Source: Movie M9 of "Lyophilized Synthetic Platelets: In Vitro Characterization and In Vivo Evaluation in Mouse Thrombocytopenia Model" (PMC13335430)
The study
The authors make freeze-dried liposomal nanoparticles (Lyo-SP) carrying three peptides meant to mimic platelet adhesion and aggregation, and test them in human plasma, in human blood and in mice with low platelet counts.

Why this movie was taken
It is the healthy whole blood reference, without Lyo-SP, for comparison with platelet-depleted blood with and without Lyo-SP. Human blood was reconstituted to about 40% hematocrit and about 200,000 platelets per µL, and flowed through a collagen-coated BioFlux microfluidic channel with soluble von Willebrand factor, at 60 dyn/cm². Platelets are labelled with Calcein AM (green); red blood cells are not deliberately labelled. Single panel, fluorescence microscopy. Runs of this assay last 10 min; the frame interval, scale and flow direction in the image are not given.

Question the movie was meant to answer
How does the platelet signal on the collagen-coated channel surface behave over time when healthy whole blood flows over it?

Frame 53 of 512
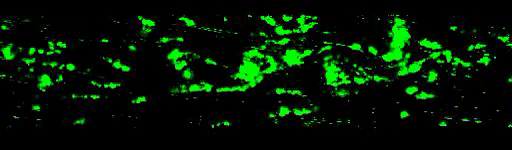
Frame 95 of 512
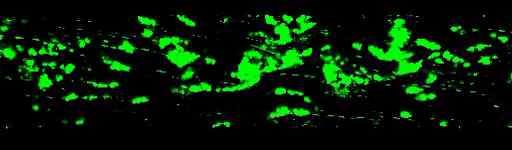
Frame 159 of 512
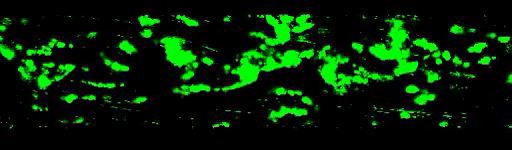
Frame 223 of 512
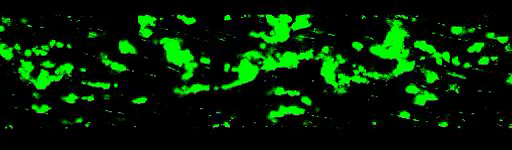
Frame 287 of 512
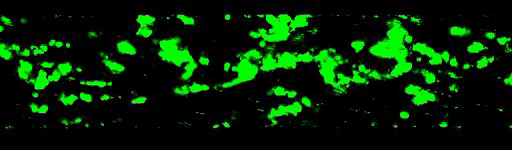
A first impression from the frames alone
An initially continuous platelet strand breaks into rounded beads with a small remnant between. Platelets form a nearly continuous thin strand early on. By about 132 to 146 a gap has opened and a small spot sits between the two pieces; it is still there at the end. The detached left piece then becomes two rounded clumps by about 379 to 394. The strand is losing continuity while neighbouring masses are gaining links. Contractile platelets pulling toward better-anchored points could thin and snap the weak spans, leaving a remnant on its own foothold. Shear removal of poorly held platelets is the plain alternative. The notes describe joining at length but not this opposite process.

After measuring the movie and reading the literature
Platelet strand was in pieces from the start
The platelet strand did not break into beads: its main gap was there from the start, a small cluster landed in that gap later, and the only link seen to open was the cluster's brief join to the strand beside it, which then drifted sideways as one piece.

What speaks against the finding comes first. The strand was never continuous: the main gap is open in 489 of 489 frames, f20-508, at all four thresholds tested, and the left piece began as three clusters. The spot was not left behind by a break. It arrived: fluorescence in the gap rose from 863 at frame 20 to 4309 at frame 80. The first reader named lack of initial continuity as a refutation, and for the main gap it is met.

One real parting remains, a single event. The new cluster touches the right strand in 45 of 45 frames f45-89 at thresholds 40-120. Later it is apart in 406 of 406 frames at threshold 120, but in only 209 of 406 at threshold 40, so a dim bridge may persist. The left clumps were separate at frame 132, fused, and were separate again at frame 394.

Is contraction the cause? The reader predicted inward movement before opening. The strand mid-line is at 88.7 at both frames 61 and 93, while the neck weakens from 181 to 123. The prediction failed. Most of the strand's shift came after the neck had reached 20 at frame 196, and the neck partly refilled near frame 340. The strand tip did not retract along its axis. Shear loss or rearrangement at a weak contact is at least as likely.

The strand does move, and this is the solid positive result: about 7 px across the channel, smoothly, with no overlap between its frame-60 and frame-500 positions. In the same direction, 10 of 10 other trackable aggregates moved 2.5 px or less over f100-500; over f100-300 it was 14 of 15, with one growing aggregate moving 9.4 px. I infer consolidation of the neighbouring aggregate, untested here. Leftward motion of the spot is not informative because 9 of 10 trackable aggregates also move left. Saturation, unknown flow direction and unlabelled collagen limit any mechanism. Passing cells fade after about frame 400.

There is no clear repeat in 0 of 3 other movies opened; M5 has one weak candidate and M10 is too dim.

The paper uses M9 as an accumulation reference. Figure 5A shows the end arrangement without comment. Local contraction of platelet aggregates on collagen is published (PMC9192180), and contraction under flow without fibrin is cited in PMC7596481. What is left as new is the description of one small cluster joining and leaving a moving strand. The useful lesson is modest: beads at the end of such a movie need not mean that a strand broke.

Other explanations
(a) Tension snaps a continuous strand, leaving a remnant: refuted for the main gap (open 489 of 489 frames) and for the remnant's origin (it arrives). For the small neck only, covered by the ~0.35 above.
(b) Shear loss or rearrangement of loosely held platelets at the neck: ~0.45 as main cause of the opening. For: dimming starts before movement; remnant fluorescence falls 4309 to 2919 (f80-260). Against: remnant persists, 3647 at f508, no discrete downstream loss was identified; the one abrupt drop (-1578, f343) is the end of a transient gain.
(c) Drag along the flow: 9 of 10 trackable aggregates move to -x, median -4.7 px, f100-500, so the remnant's -3.5 px is not specific. Does not easily explain a crosswise shift. Flow direction undetermined.
(d) Erosion on one side and growth on the other mimicking the shift: less likely since steps are small and the midline is smooth, but not excluded with saturated display; strand area grows 47 to 79 px (f60-500).
(e) Drift or dimming: shift is local, so drift <0.05. Threshold matters: at 40 the neck is open in only 209 of 406 frames.
(f) Change in perfusion: passing-cell signal falls from 628 (f361-380) to 239 (f401-420) and ~10 px/frame, near the left clumps' re-separation; boundary was already ~120 at f340.

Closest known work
Nearest opened: PMC9192180. Same: whole-blood platelet aggregates on collagen contract locally as well as globally. Differs: 100/s, then stopped flow; no bridge opening followed.
PMC7596481 (opened): describes thrombus growth and shrinkage as a balance of accumulation, embolization and contraction, and cites Ono et al. for contraction under flow at 1,800/s without thrombin or fibrin (Ono not opened). Differs: occlusive clots in a stenosis.
PMC10877441 (opened): myosin IIA drives clot contraction and affects GPVI responses; no strand splitting in passages read.
PMC6416331, PMC6499828: abstracts only, contractile force and clot mechanics under shear.
Left as new: only the description of one small cluster joining and parting from a moving strand; no new mechanism is shown.

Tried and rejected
The first draft favoured contraction as the cause of the neck opening (0.65); the timing test went against this and it was lowered to 0.35. The first draft also said aggregates elsewhere move 0-2.5 px in y without limit; that holds for 10 of 10 over f100-500 but 14 of 15 over f100-300 and 26 of 27 over f300-500.
Strand lower-edge shift of 10 px at x=240 is not used as translation, since that column was merged with the mass above until about f132. Block tracks gave -5.6 px at x=226 and -4.0 at x=234 but only -1.9 at x=245, smaller than edge measures; not aligned by texture because of saturation. Whole-frame registration implied ~3.4 px vertical shift, not shared by trackable aggregates, so rejected as drift. One block-matching script failed.
Split/merge contour counts at threshold 100 over five intervals: M9 10 splits, 33 merges; M5 3, 30; M11 0, 6; M10 too dim (99.5th percentile 28). Crude, intensity dependent; the method does find the visible left-piece split at (191,88). A second M9 site (454,58) looks similar by eye but was not tracked.

